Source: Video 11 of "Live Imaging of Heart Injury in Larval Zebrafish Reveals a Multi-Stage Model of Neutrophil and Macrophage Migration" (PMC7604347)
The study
The authors use a laser to make a small local injury at the apex of the heart ventricle in anaesthetised zebrafish larvae 3 days after fertilisation, then film neutrophils and macrophages in the living animal. They compare this injury with cutting the tail fin.

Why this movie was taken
It follows macrophages at and around one lasered heart for about a day. The larva is Tg(myl7:GFP;mpeg1:mCherry): heart muscle is green and mpeg1-expressing cells, used as the macrophage marker, are magenta. It is a single panel from light sheet microscopy, synchronised to the heartbeat so that the beating heart appears still. Each image is a maximum intensity projection of a 3D stack (1 µm z-spacing, one stack about every 3 min, 23°C). The printed clock runs from 1.00 to 24.95 hours post injury (hpi). Scale bar 50 µm. The injury site is not labelled in the two frames checked.

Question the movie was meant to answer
Where are macrophages relative to the injured heart over the first day, and how do their number, shape and movement behave over time?

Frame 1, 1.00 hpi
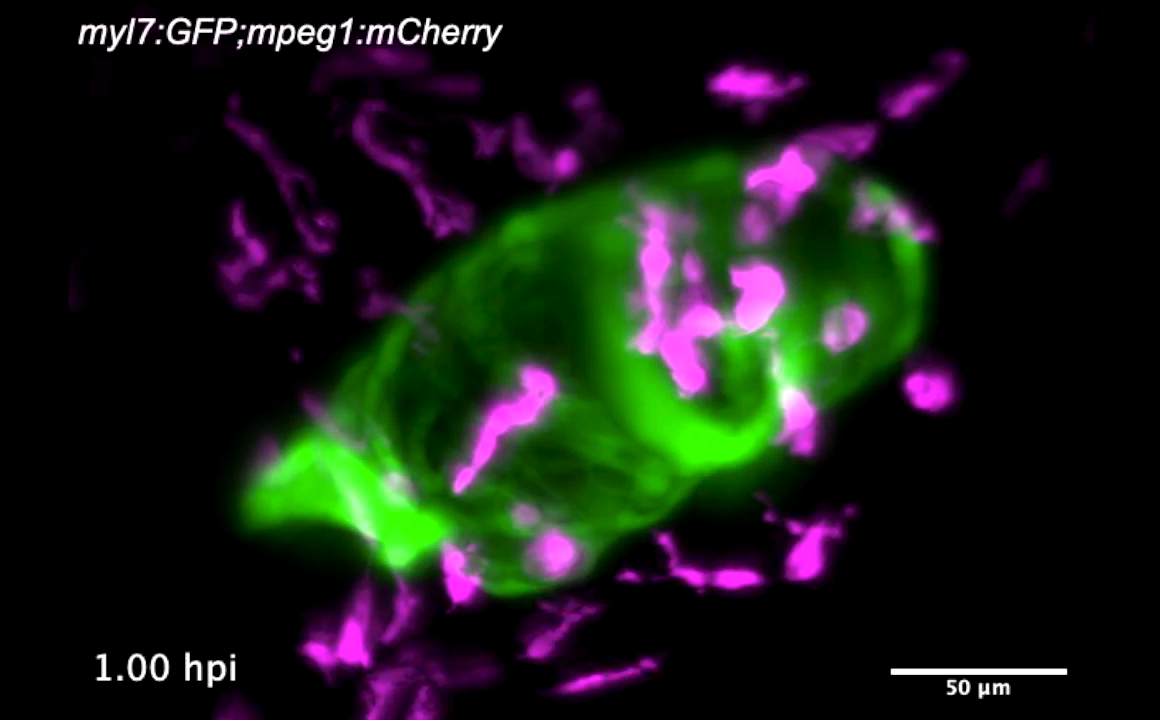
The heart of a 3-day-old zebrafish larva is a beating two-chambered tube. Its atrium fills and squeezes blood through the atrioventricular canal into the ventricle, which ejects it through the outflow tract. myl7:GFP marks the contracting muscle wall: two broad, thin-walled regions joined by an intensely labelled curved band, probably the canal or overlapping chamber walls. I would not assign the apex or wound from this view alone.

mpeg1:mCherry marks macrophages, which in other tissues patrol, sense signals from damaged cells, crawl toward them and engulf debris. The laser has killed a small patch of ventricular muscle, and the movie asks whether macrophages gather there, how long they stay and how their shape changes.

One hour after injury, macrophages already surround the heart and roughly ten overlap it. Many in the neighbouring tissue are long and branched, a shape that fits probing or crawling, while several over or beside the heart are compact or rounded, and a cluster of large cells lies near the curved muscle band. This could be early recruitment, but without a pre-injury frame they could equally be residents. Because depth is collapsed in the projection, overlapping cells may lie on, within, in front of or behind the heart wall.

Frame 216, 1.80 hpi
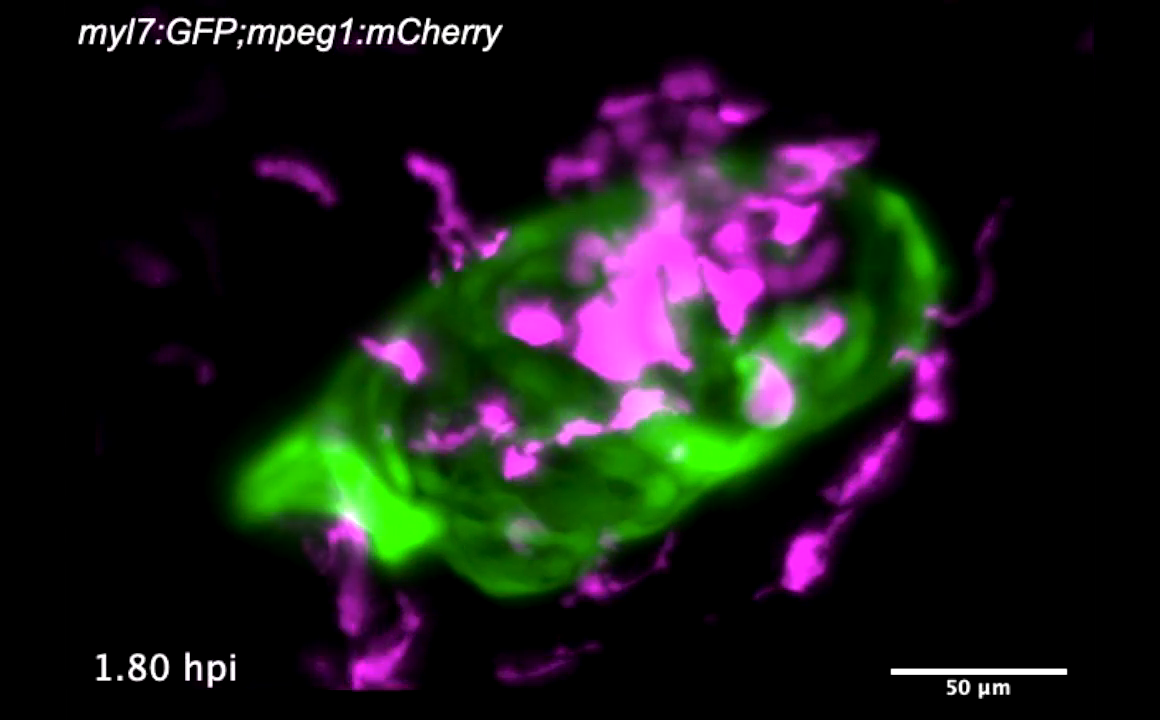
Macrophages are gathering over the injured side of the heart. The authors' arrowhead now marks the wound at the upper edge of the heart, so the ventricular apex can be assigned, and a compact macrophage already lay beside it at 1.00 hpi. By 1.35 hpi rounded cells crowd the nearby wall; by 1.80 hpi they extend beyond it and join a large fused-looking patch over the mid-heart, probably several overlapping cells.

Forty-eight minutes is too short for division to explain this rise. Crawling at a few micrometres per minute, typical of zebrafish macrophages elsewhere, would suffice, probably guided by signals from dying muscle. Many branched cells beside the heart are gone from their earlier positions, which fits inward movement, though I cannot trace their paths.

Recruitment is not yet tightly focused: the densest patch lies roughly 50 µm from the marked wound. The curved muscle band also looks different, so a shift in heart orientation or beat phase may contribute to the apparent rearrangement.

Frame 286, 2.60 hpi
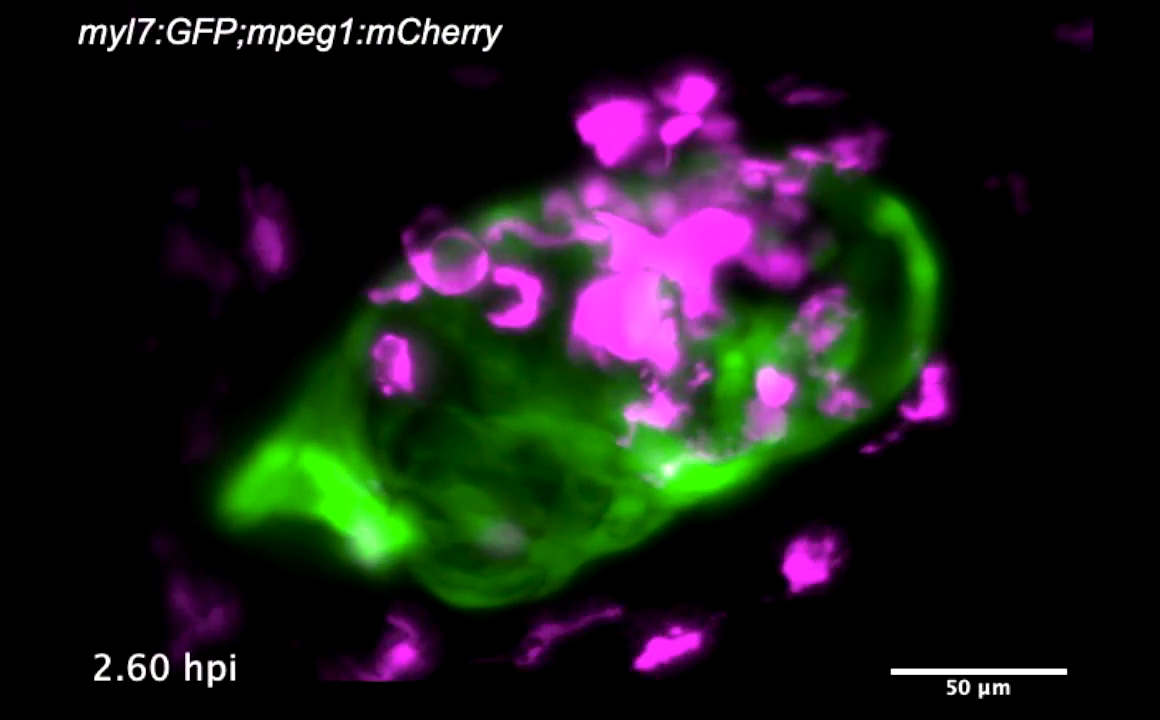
Macrophages outside the heart's upper wall are shifting from crawling to rounding up and staying put. They gather about 70 µm along that wall from the marked wound, not at the wound itself, where signal does not grow. A long cell reaches this tissue at about 2.15 hpi; by 2.20 hpi a large compact cell sits there, probably the same one, and it remains. Thin, branched cells over the mid-heart disappear as separate shapes, some probably joining the central patch, which holds its position.

Several cells now look like cups or shells. Along the heart's upper edge, one closes from a cup at 1.95 hpi into a ring nearly 20 µm wide by 2.05 hpi and persists. Its crescent-shaped neighbour closes at about 2.25 hpi, compacts, and opens into a crescent again by about 2.45 hpi. This suggests macrophages wrapping unlabelled debris or carrying large vacuoles after engulfing it, although swelling of stressed cells would look similar. No GFP-positive cargo is clearly resolved inside, so I cannot say they are eating heart muscle.

The heart's outline barely changes, so reorientation is unlikely to explain these shapes.

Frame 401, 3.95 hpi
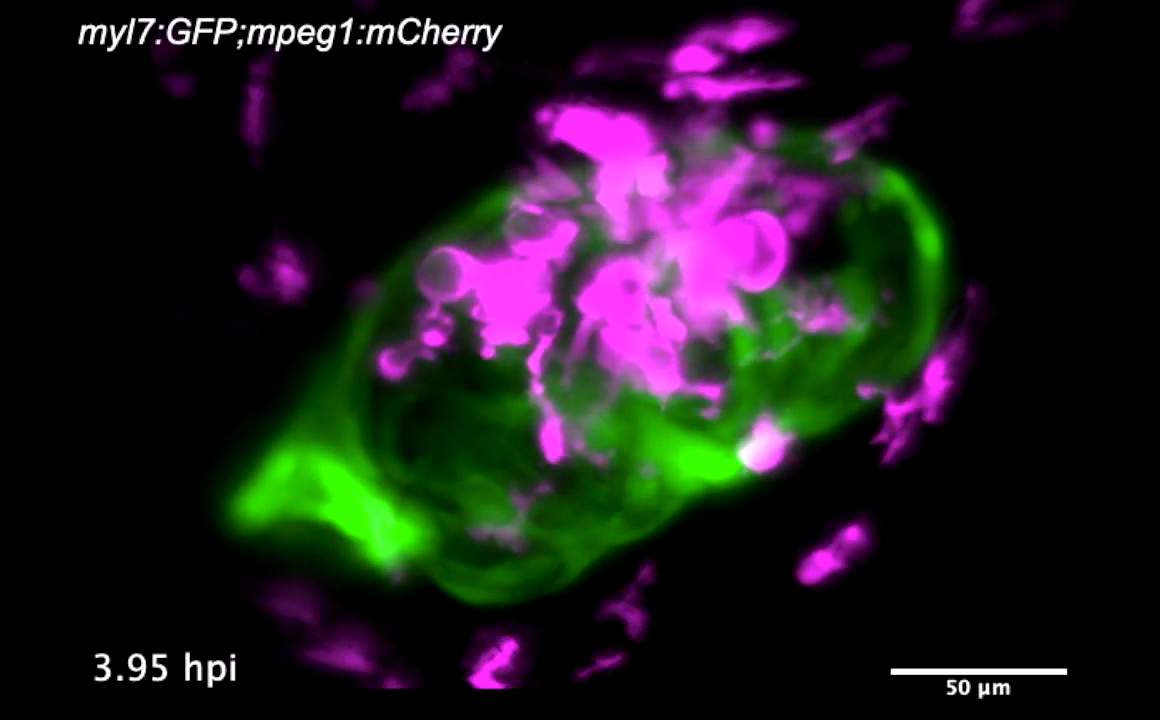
Macrophages outside the upper wall are becoming mobile again, and the gathering over the injured side is growing denser. The compact cells there stay rounded until about 3.15 hpi, then stretch and send lobes toward the heart; by 3.95 hpi their signal is continuous with the central patch, so their rounding was only a pause. Crawling from nearby tissue probably adds cells, but overlap prevents a count.

One recruit can be followed within the heart. A macrophage on the far side of the ventricle sends a long, thin process toward the masses from about 3.80 hpi. By 3.95 hpi its body has been drawn up along that process to the mass nearer the strongly GFP-labelled end, as if the process had scouted the route.

The shell shapes prove dynamic. The crescent cell compacts by 2.80 hpi, opens into a shell about 20 µm wide by about 3.05 hpi, turns solid at 3.90 hpi and is part of a branched mass by 3.95 hpi. A new shell forms at the central patch from 3.30 hpi, while the older ring persists. Such reversibility favours large vacuoles or repeated wrapping of unlabelled material over terminal swelling, though neither is proven. A pale macrophage at the heart's opposite edge could contain GFP, but overlap with bright muscle could explain it.

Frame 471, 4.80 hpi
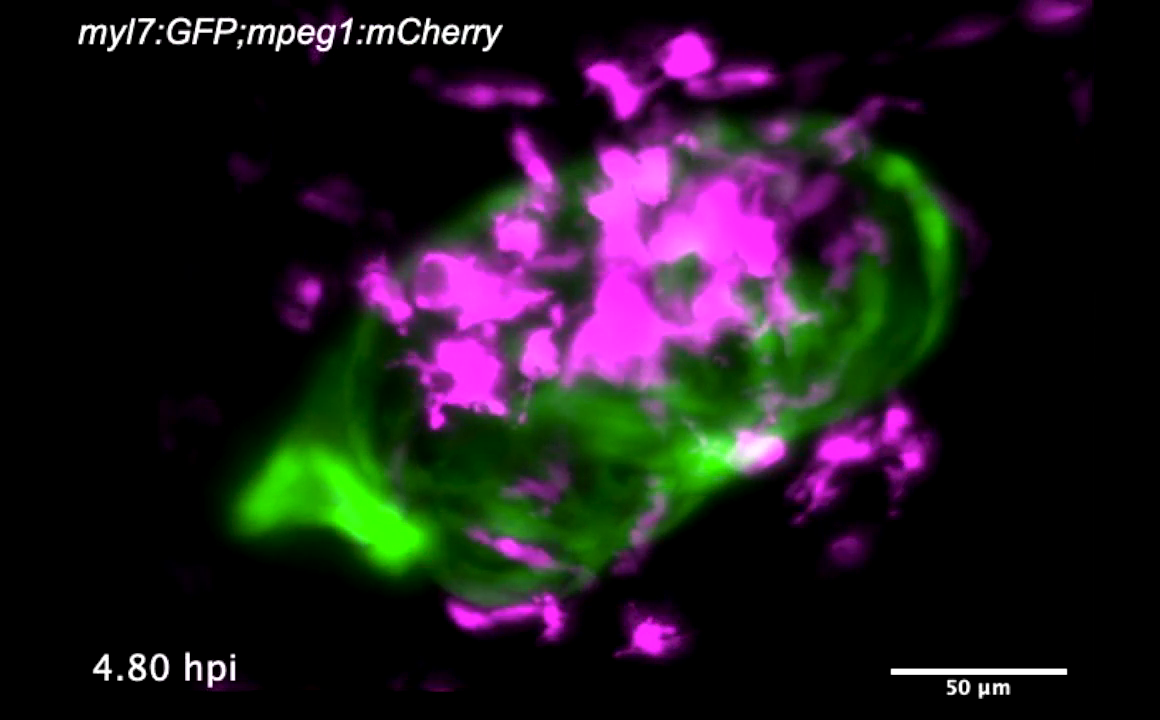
Macrophages are still being added over the injured side, even as the dense masses loosen into separate, actively probing cells. Their footprint on the heart grows by about 15% to its fullest extent so far. One recruit is visible: a cell outside the heart sends a thin process past the strongly GFP-labelled end at 4.25-4.35 hpi, threads through, has its leading body over the heart by 4.45 and reaches the mass nearest that end by 4.50-4.55. It covers about 70 µm in some 20 minutes, or 3-4 µm per minute. It looks pale only where it crosses bright muscle, as expected from overlap.

That mass bristles with fine protrusions by 4.35 and resolves into at least two bodies by 4.60. The second body is probably the newcomer, so overlap and arrival explain it better than division.

The group straddling the upper wall also breaks up: compact bodies appear outside from 4.50 hpi while the inner part stays with the central patch, where a gap has opened. Movement is therefore not purely inward. The central shell fills in by 4.20 hpi, again showing that these shapes are temporary.

Macrophages also move along the opposite heart margin, probably surveying it. The pale cell there stays put but flattens, and its possible GFP cargo remains unresolved.

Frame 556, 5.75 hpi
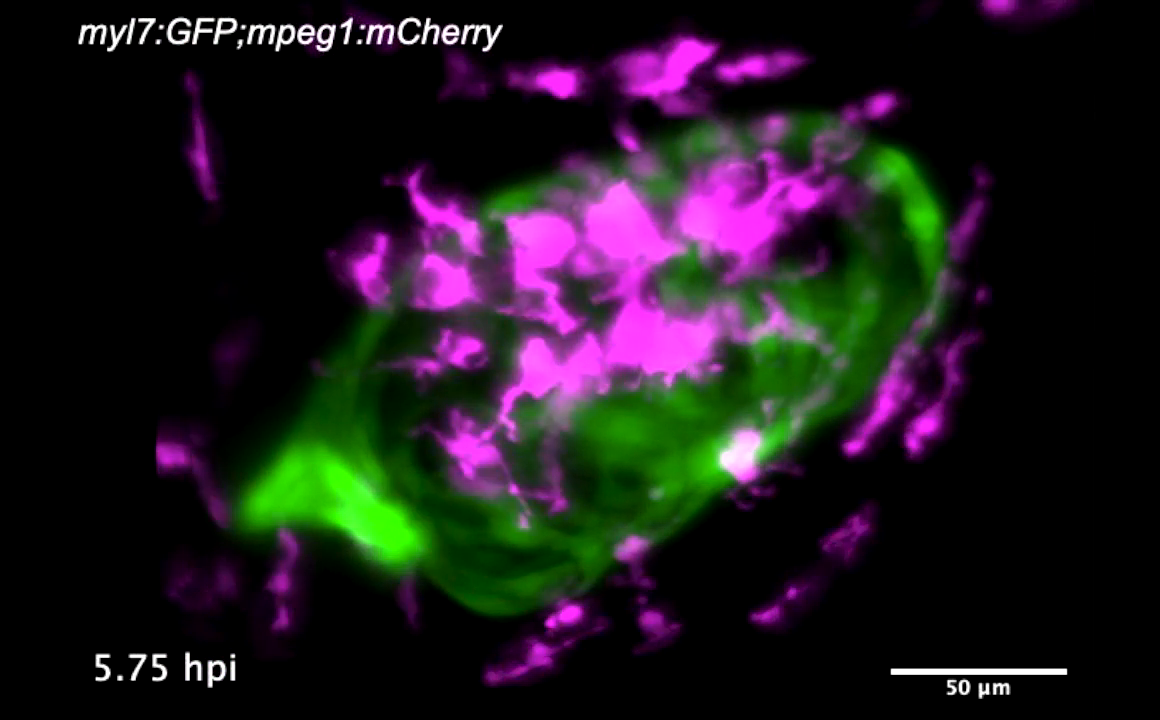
Macrophages over the injured side are spreading into smaller, separately outlined bodies, and their total footprint falls after about 5.2 hpi. At 4.90 hpi a column of cells still bridges the upper heart edge, well away from the marked wound, reaching macrophages outside. It soon breaks, and by 5.25 hpi large compact cells lie just inside the wall. The last compact body at the edge shrinks after 5.65 hpi and is gone from there by 5.75 hpi, though I cannot tell whether it moved in or out.

The central mass stretches along the heart by 5.25 hpi, then separates into several bodies with trailing processes by 5.60 hpi. Farther along the wall, the two bulky masses give way to ring-shaped and thin branched cells, consistent with cycles of protrusion, retraction and probably vacuole formation. Rearrangement of overlapping cells explains much of this, but a count remains unsafe.

Across the heart, a branched cluster becomes long cells aligned with the margin, probably crawling along tissue there. The pale macrophage stays put and rounds up; its GFP-like signal persists, which permits engulfed muscle but does not prove it.

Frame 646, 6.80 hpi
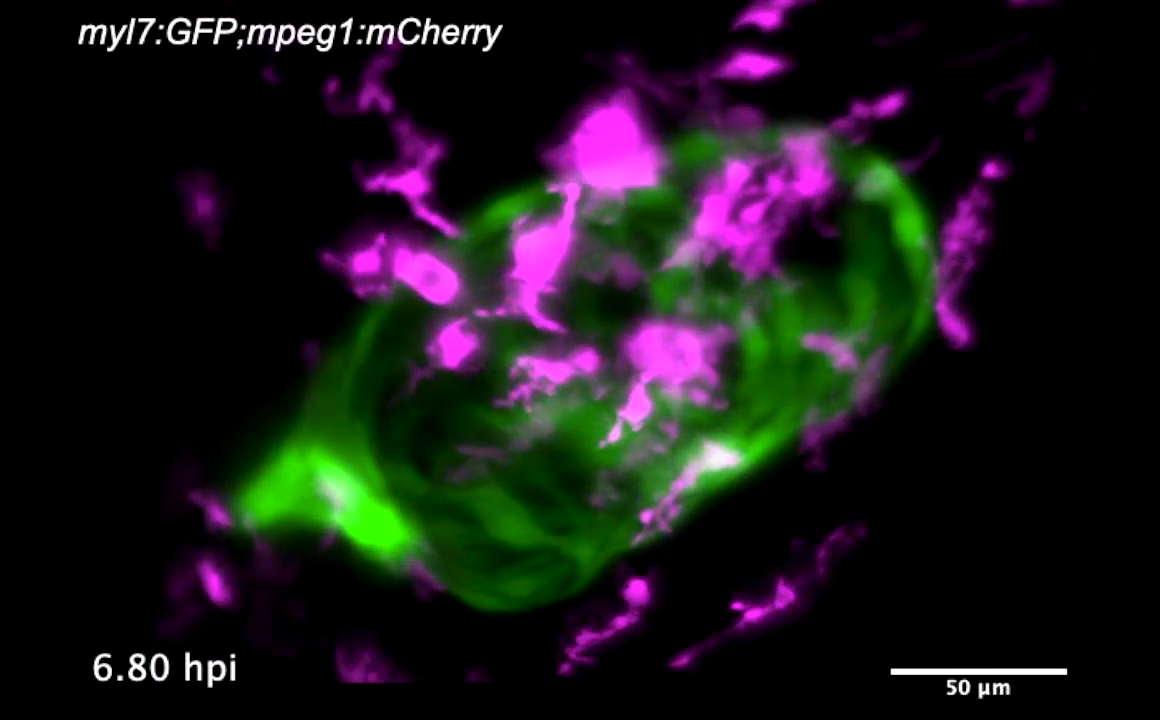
Macrophages are now leaving parts of the injured heart, so the gathering thins through departure as well as loosening. One of the large compact cells inside the upper wall holds its place until about 6.45 hpi, turns irregular, then reaches the wall's outer side by 6.80 hpi. It shifts roughly 20 µm in 20 minutes, a plausible crawling speed, though the projection cannot show whether it crossed muscle or slid over it. Its neighbour stays and extends a process toward it.

A branched macrophage on the far side probably makes a longer trip, passing the intensely GFP-labelled muscle at 6.10 hpi and leaving the margin by 6.30 hpi. Meanwhile, a newly arrived branched cell lingers outside the upper wall, so traffic remains two-way. The central mass sheds a slender body, probably an overlapping cell.

The pale macrophage finally elongates along the margin. Its long process carries only mCherry while the pale signal stays over bright muscle, and the passing macrophage also paled there. This weakens the case for GFP cargo and favours simple overlap.

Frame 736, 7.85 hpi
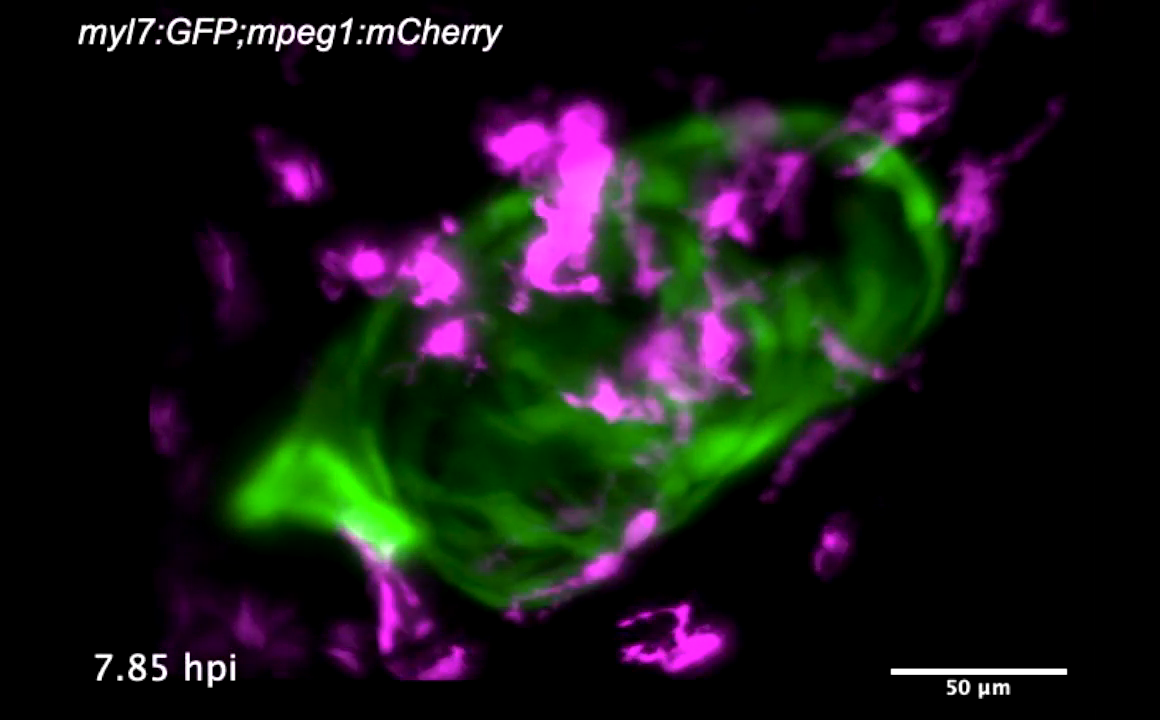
Macrophages at the injured side's upper wall pull apart and reconnect, so leaving the heart is not a one-way step. The mass just outside the wall becomes lobed by 7.15 hpi and resolves into at least two rounded bodies by 7.30, so what I called one departing cell was probably several overlapping ones. One body moves away from the heart by 7.50, yet by 7.85 the outer and inner macrophages again form a continuous column across the wall, by contact or by overlap.

The cells beside the marked wound itself thin out. The looped and branched mass there breaks into separate bodies, and macrophage signal within 25 µm of the wound roughly halves between 6.9 and 7.4 hpi. The injury site is therefore not holding its early visitors in place.

The inner macrophage keeps its base in place while sending out and withdrawing arms, with a small vacuole-like hollow at 7.15, suggesting local probing. Nearby compact cells barely move, but the branched visitor outside has gone by 7.30.

The pale macrophage's body follows its process along the opposite margin by 7.00. Away from the bright muscle it shows only mCherry, so overlap best explains its earlier GFP-like signal.

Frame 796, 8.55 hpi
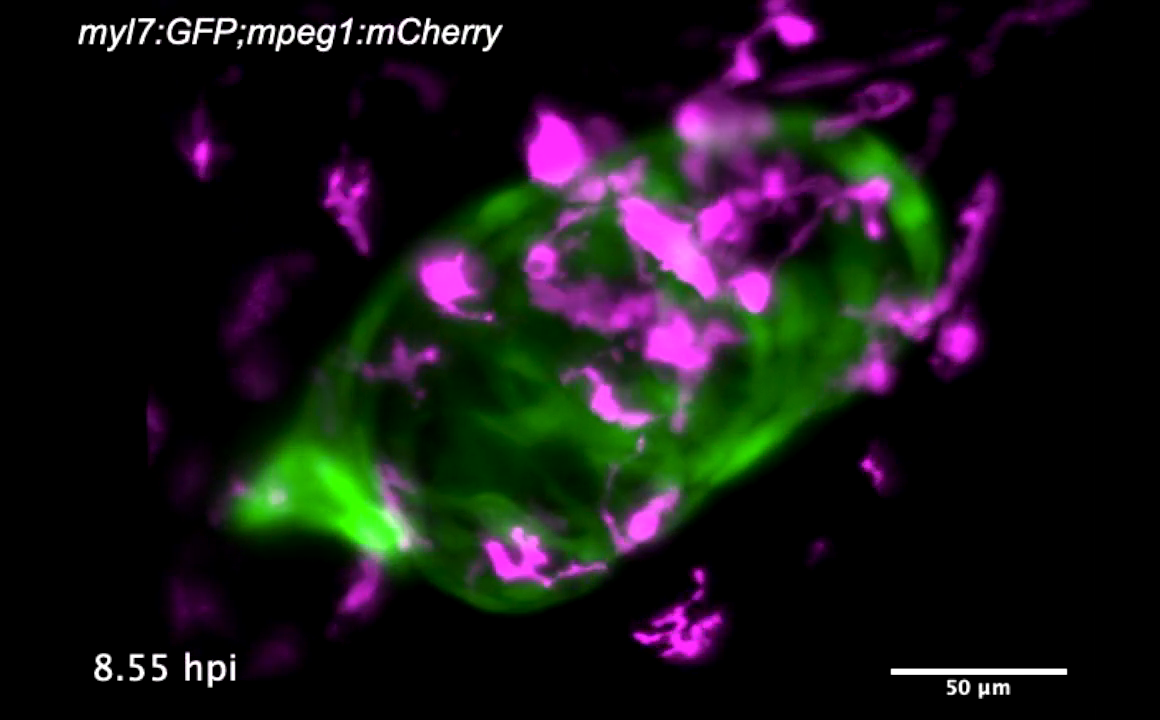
Macrophages at the injured side's upper wall contract into one mass and then separate, with one heading back over the heart, so the traffic now turns inward. The column shortens from its inner end: by 8.10 hpi the outer bodies have merged in outline at the wall, and by 8.35 the inner base is a small crescent, ending the anchoring I described earlier. From 8.35 the mass reaches along the heart, and at 8.45 it splits in two. One compact body stays outside the wall, while the other becomes a long cell over the ventricle, shifting roughly 30 µm in 9-12 minutes. That speed fits crawling better than cell division. Behind it, a ring-shaped body under 10 µm wide appears where the base was, possibly a vacuolated remnant or a separate cell.

Elsewhere, a mid-heart macrophage extends a long process by 8.10 and withdraws it by 8.35. A macrophage appears at the strongly GFP-labelled end at 8.10, branches out over the muscle by 8.20 and moves along that side of the heart by 8.35, probably having crawled in there. The group is redistributing rather than clearly dispersing.

